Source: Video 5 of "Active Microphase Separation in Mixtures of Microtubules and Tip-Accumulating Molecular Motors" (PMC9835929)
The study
The authors mix purified, stabilised microtubules with kinesin-4, a motor that walks to microtubule plus ends and accumulates there, and map how the mixture organises itself as tubulin, motor and bundling-agent concentrations are varied. There are no cells: tubulin is from bovine brain, and the motor is human Kif4A made in insect cells.

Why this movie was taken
It is the highest tubulin concentration of the series without bundling agent, 40 µM tubulin with 200 nM kinesin-4, with ATP and a regeneration system. One 3D rendering of fluorescence image stacks is shown on a white background. Kinesin (GFP) is blue and tubulin (Alexa 647) is grey to black. The standard chamber is about 80-100 µm high. A printed clock runs from 0 to 318 min; stage captions appear in some frames. Many frames are repeats. No scale is stated. The concentrations come from the text matched to this file number, not from labels in the frames.

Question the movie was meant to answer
How do the arrangement of the microtubules, the location of the kinesin and the overall shape of the material change over time at this concentration?

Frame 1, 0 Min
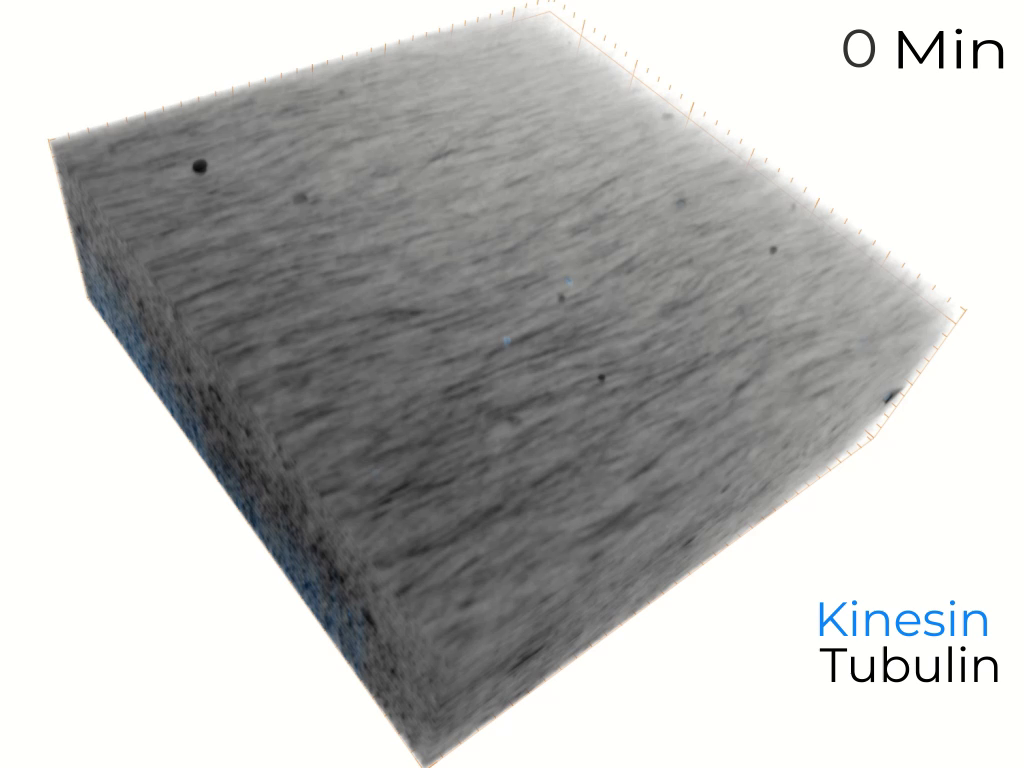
The system is a purified cytoskeletal material: stabilised microtubules, which neither grow nor shrink appreciably, and the motor kinesin-4, fuelled by regenerated ATP. Each motor walks to a microtubule's plus end and lingers there. If end-bound motors also hold neighbouring filaments, they can pull plus ends together and sort filaments by polarity; in more dilute motor–microtubule mixtures this commonly gives asters. Here tubulin dimers outnumber motors about 200 to 1, and the filaments are crowded. The experiment asks whether motors can still sort such a dense array, where they end up, and whether the local forces reshape the whole material.

At the start the microtubules fill the imaged volume as a continuous, aligned array. Fine streaks on the broad face share one main direction, while the cut side face looks speckled, as expected if many filaments are seen nearly end-on. Steric crowding probably favours this nematic-like order, and flow during chamber filling may have set its direction. Alignment does not reveal polarity; plus ends probably still point both ways. Kinesin has formed no distinct sheets or aster cores: its signal is diffuse and mottled along the lower side face, with only rare specks on top. Dense tubulin may mask it elsewhere in this rendering, so that is not firm evidence of motor layering. No contraction is evident yet.

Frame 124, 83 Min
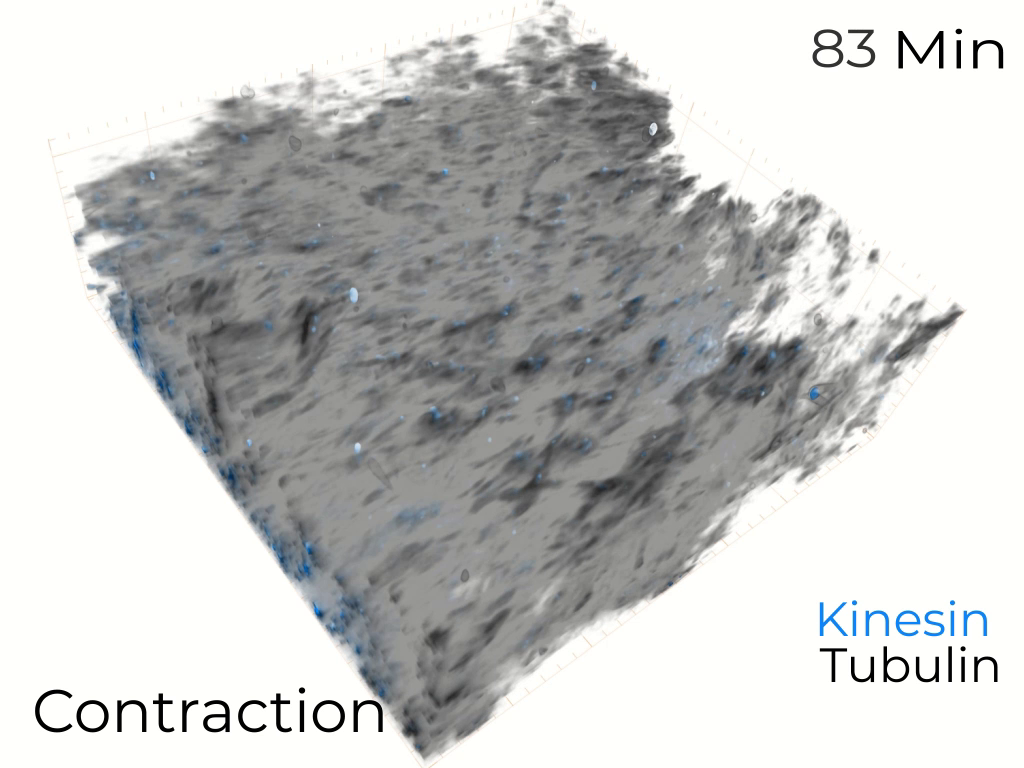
The motors have begun to pull the microtubules together, and the continuous array is breaking up into a contracting network. Over the first 40 minutes or so the filaments coarsen in place, gathering into dense streaks that keep the original alignment and leave paler gaps between them. Retreat comes later and faster: from about 55 minutes the far margins turn ragged and empty, and by 83 minutes large notches have opened and some bundles bend away from the common direction.

Kinesin changes alongside, from a diffuse mottle to discrete clumps on the side face and many small foci, several within dense tubulin patches. This fits motors bound at plus ends gathering those ends into local clusters, which would draw filaments inward as they sort, but polarity is not visible here. Thinning tubulin may also unmask kinesin, and bleaching could pale the gaps, though neither would easily explain the torn edges and bent bundles.

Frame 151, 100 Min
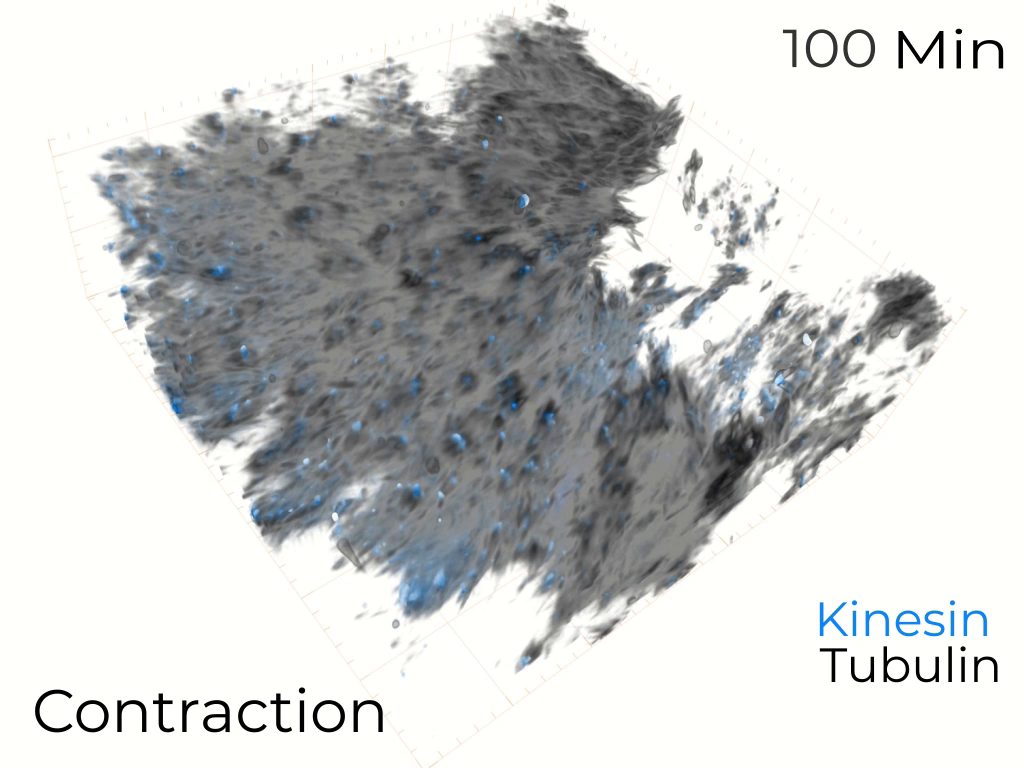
The network is now contracting strongly enough to tear itself apart. The side face that was nearly intact at 83 minutes gives way first at the near corner: by 88 minutes a gap opens there, crossed by thin strands, and by 97 minutes most of those strands are gone and the margin has retreated well inside the imaged volume. The notch opposite also deepens, stranding small islands of filaments. Motor-driven tension probably concentrates in the weakest, least-connected regions, while filaments still linked are drawn into denser masses such as the darkened far lobe. Between these masses the bundles now run steeply across the original alignment, as expected if pulling turns them toward the line of tension.

Kinesin foci become brighter and more numerous, and broader kinesin-rich patches mark the torn margin and the thin zone beside the notch. Motors may be gathering plus ends there, but thinner tubulin could also simply reveal them. Sorted polarity layers are not yet evident.

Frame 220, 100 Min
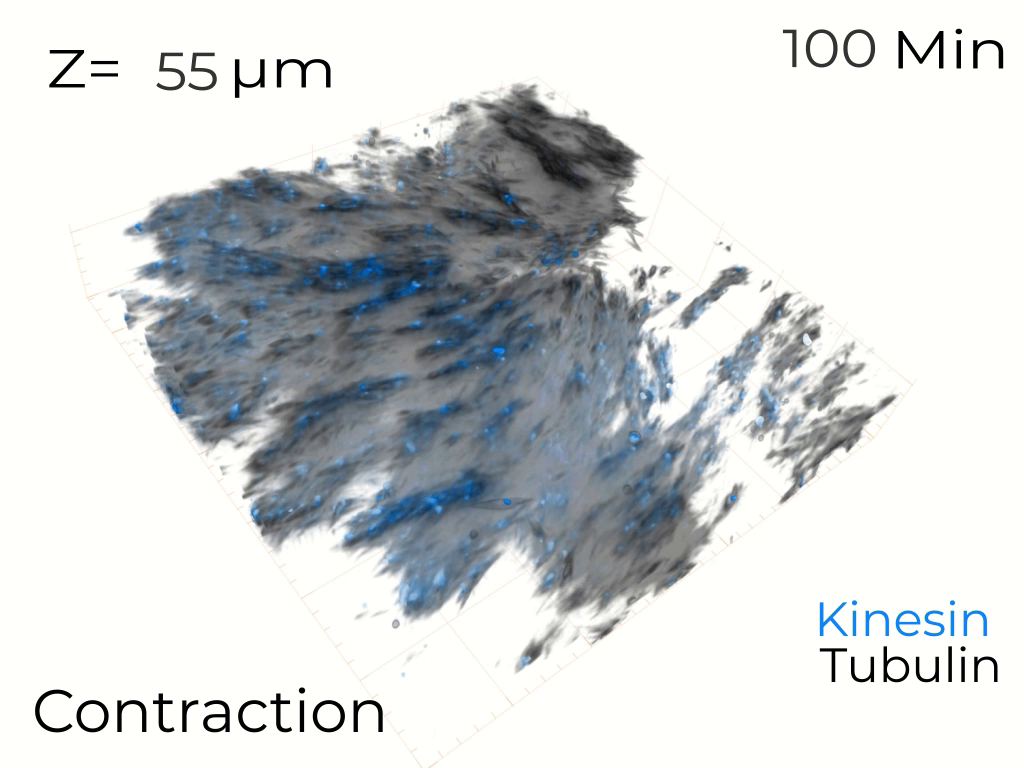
The material does not change here: the clock stays at 100 min while a virtual cut descends from 102 to 55 µm, exposing the interior of the same contracting network. Microtubules still form a connected mass at mid-depth, so contraction has not simply left a surface skin. Dense bundles fan out from the narrow waist beside the notch, suggesting that this bridge carries tension between the far lobe and the rest.

Kinesin is much more abundant inside than the upper surface suggested. Its scattered foci give way to elongated patches within the tubulin-dense streaks, as expected if motors are gathering plus ends into extended clusters. Whether these are plus-end layers seen edge-on or motors spread along bundles cannot be resolved. The far lobe remains kinesin-poor even when cut, so motor and tubulin densities do not simply match. The kinesin-rich torn margins noted earlier now look less special, probably partly revealed there by thinner tubulin.

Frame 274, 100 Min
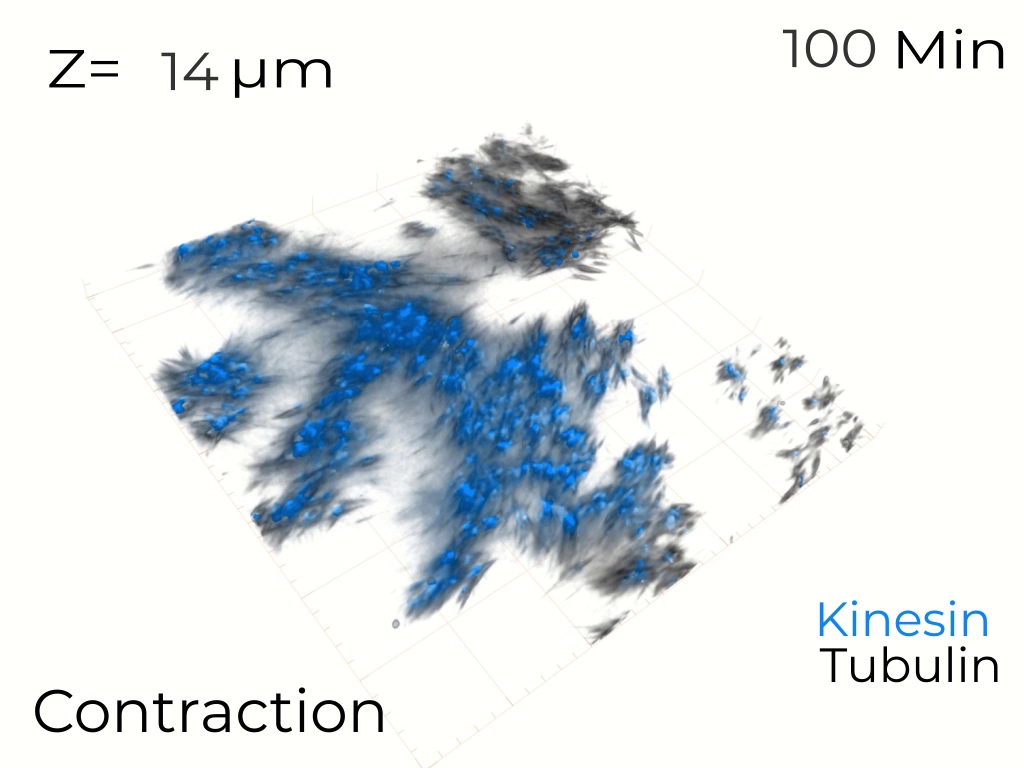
The clock is still at 100 min, so nothing moves. The deeper cut, from 55 to 14 µm, shows how unevenly the network is organised with depth. Near the base, microtubules are gathered into separate lobes with pale gaps between them, whereas at mid-depth they formed a nearly continuous mass. A gap opens beside the waist below about 50 µm, but behind it a dense microtubule bridge still joins the far lobe to the rest down to about 25 µm, and only near 15-20 µm is it reduced to faint strands. Tension could therefore be carried across most of the height, not just near the top.

Kinesin now forms dense, knobbly clusters that merge into branching domains, with kinesin-poor microtubules bristling outward as fringes. Some small detached islands have a similar arrangement. This is what plus ends gathered inside and minus ends pointing out would produce, though polarity is not labelled. The remaining slab is thin, which probably exaggerates both the gaps and the kinesin. The far lobe is not as kinesin-poor as I said: scattered foci appear deeper, though still fewer than elsewhere.

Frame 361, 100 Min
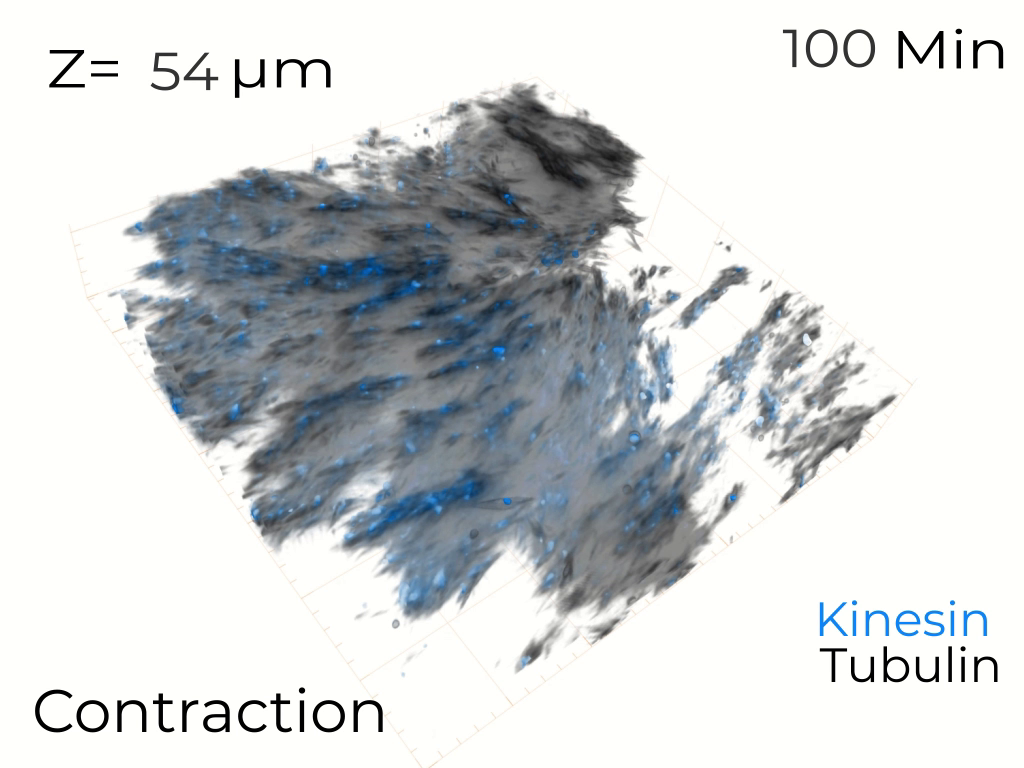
The network does not change over this interval, because the clock stays at 100 min. The cut reaches the base and then rises through the same frozen volume to 54 µm. Near zero only a faint, patchy layer of microtubules remains, with a few kinesin clumps; so thin a slice would look faint even if the filaments were dense, so it says little about attachment to the floor. By 7-12 µm the lobes are already well filled but still separated by pale gaps, and these close as the cut rises. The mass is therefore probably narrower near its base. Whether contraction pulled it away from there cannot be told without an earlier section.

The kinesin-rich node beside the waist remains visible as the cut rises to about 43 µm, but overlying tubulin lets deeper motors show through, so its true height is uncertain. Kinesin domains elsewhere are already muted at 20 µm and mostly veiled by 54 µm. That masking weakens my earlier reading of new surface foci as motor gathering. The islands across the notch also look less isolated than I said: higher up, they lengthen into strands, some approaching or joining the main mass.

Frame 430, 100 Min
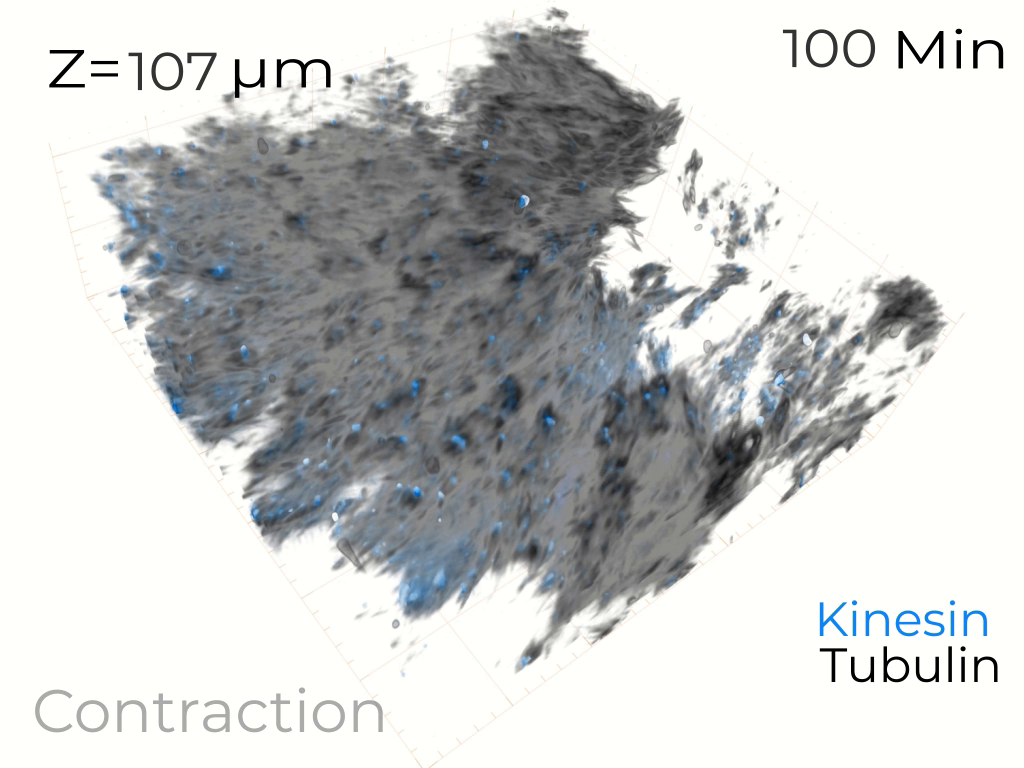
The network is still frozen at 100 min, and the cut now rises from 54 to 107 µm, restoring the whole volume. Microtubules form a broad, nearly continuous mass up to the highest sections, in contrast to the separate lobes near the base. Contraction may therefore have proceeded unevenly with height, or the upper part may hold on better, but one time point cannot separate these. Dense tubulin also spans the waist around 80-100 µm, so the far lobe is tied to the rest through most of the height.

Kinesin-rich streaks at mid-depth give way upward to smaller, compact foci, many inside dense tubulin knots. Plus-end clusters may be smaller there, or elongated ones may be cut across a different axis. The kinesin patch on the near torn margin stays visible throughout because little tubulin lies above it, so it is an exposed lower domain, not a distinct surface accumulation. More fragments appear across the notch at these heights, so tearing involves the upper layers too.

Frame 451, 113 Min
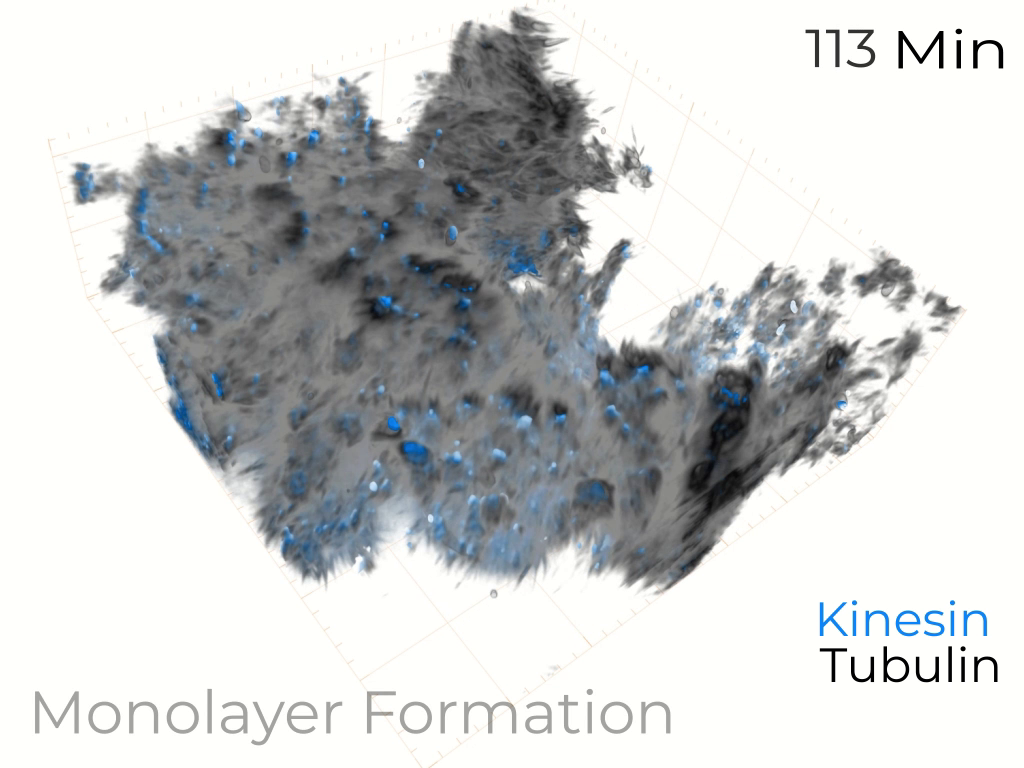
The contracting network is now rounding up, and its plus ends are probably being gathered into larger and more numerous assemblies. The torn points along the near margin shorten and merge into scalloped edges fringed with outward-pointing microtubules, while the far lobe draws toward the main mass. Across the notch, a strand swings steeper and most small islands disappear between 105 and 108 min, whether drawn in or drifting out of view.

Kinesin consolidates over the same minutes: bright foci both grow and multiply, with roughly twice as many strongly labelled clumps at 113 min as at the start, each about twice as large. A short curved line appears near the side margin, and a denser band forms on the side face. Several clumps sit within still-dense tubulin, so real motor gathering now seems likelier than unmasking alone. The caption names monolayer formation, meaning sheets with plus ends at a kinesin-rich surface and microtubules standing off it. The line and fringed edges could be early, edge-on pieces of such sheets, but no continuous layer is visible yet.

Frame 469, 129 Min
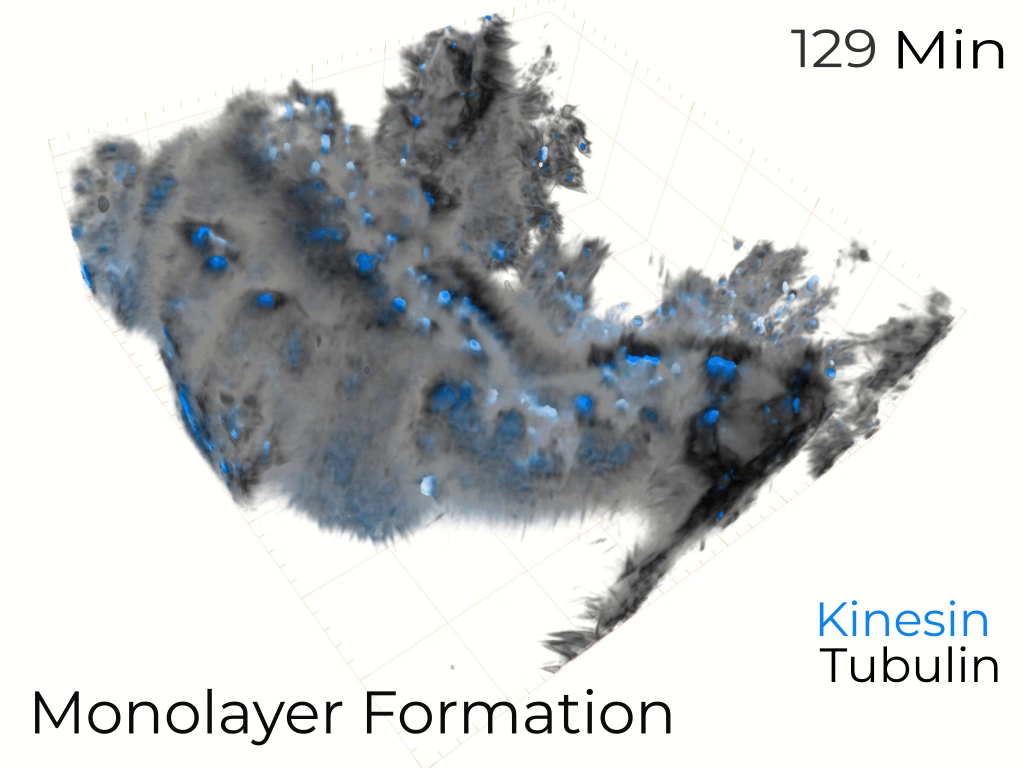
The plus-end clusters are now merging into extended domains, and the network is smoothing as it contracts. Scattered kinesin foci become fewer, larger clumps. Near the waist, foci merge into flat bars by about 118 minutes and persist, bordered by dense microtubules standing roughly perpendicular to them. This is stronger evidence for edge-on monolayer pieces, with motors probably holding plus ends in a shared plane, though polarity remains unlabelled.

The scalloped near margin becomes a smooth, rounded edge fringed with outward-pointing microtubules, while kinesin shows faintly beneath. Merging domains could reduce exposed edges much as surface tension would. The far lobe also narrows and gains kinesin foci.

A microtubule strand appears along the near side boundary around 118 minutes and thickens; a rounded lobe grows at the opposite corner. Stabilised filaments could not grow this way, so material probably moves in from outside. Some earlier emptying I attributed to tearing may likewise have been movement out of view.

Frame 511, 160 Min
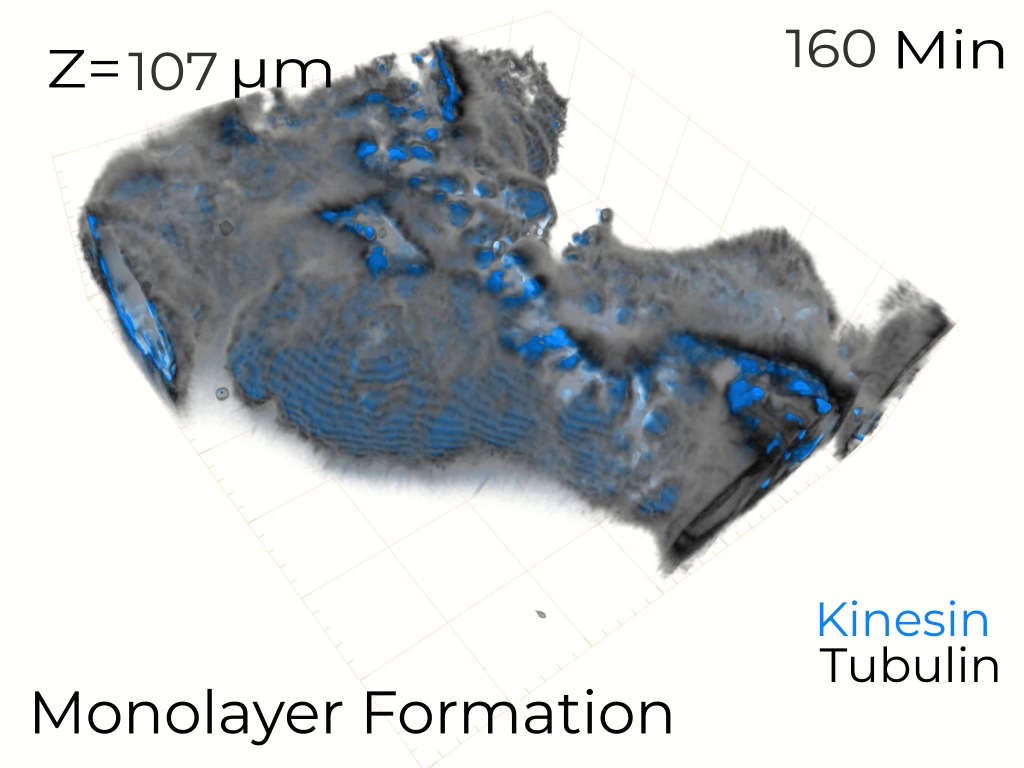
The plus-end clusters are now joining into continuous sheets, so the torn network is becoming a smoother, folded material. Beneath a thin veil of microtubules, broad kinesin areas spread across the near bulge, mainly between 136 and 146 min. Their fingerprint stripes are probably steps between optical sections, but such steps would trace a smoothly curved kinesin layer.

The clearest monolayer evidence is on the side face, where two slots appear in turn. At about 131-137 min a kinesin-lined slot with a pale interior shows beside the near bulge; it shrinks and is gone by about 144 min as the bulge pulls off the boundary. From about 146 min a larger kinesin-lined loop opens farther along the same face, around a tubulin-poor interior with dense microtubules outside. This suggests a sheet folded around a lumen, with plus ends facing in and minus ends out, though polarity is still inferred.

Sheet merging and contraction probably also remodel the edges. The ragged, kinesin-dotted fragments by the notch give way to a smooth lobe by 160 min, while the near boundary strand shortens into the main mass and a cleft deepens beside the bulge. The last jump in bright kinesin at 160 min comes from the virtual cut, not new accumulation.

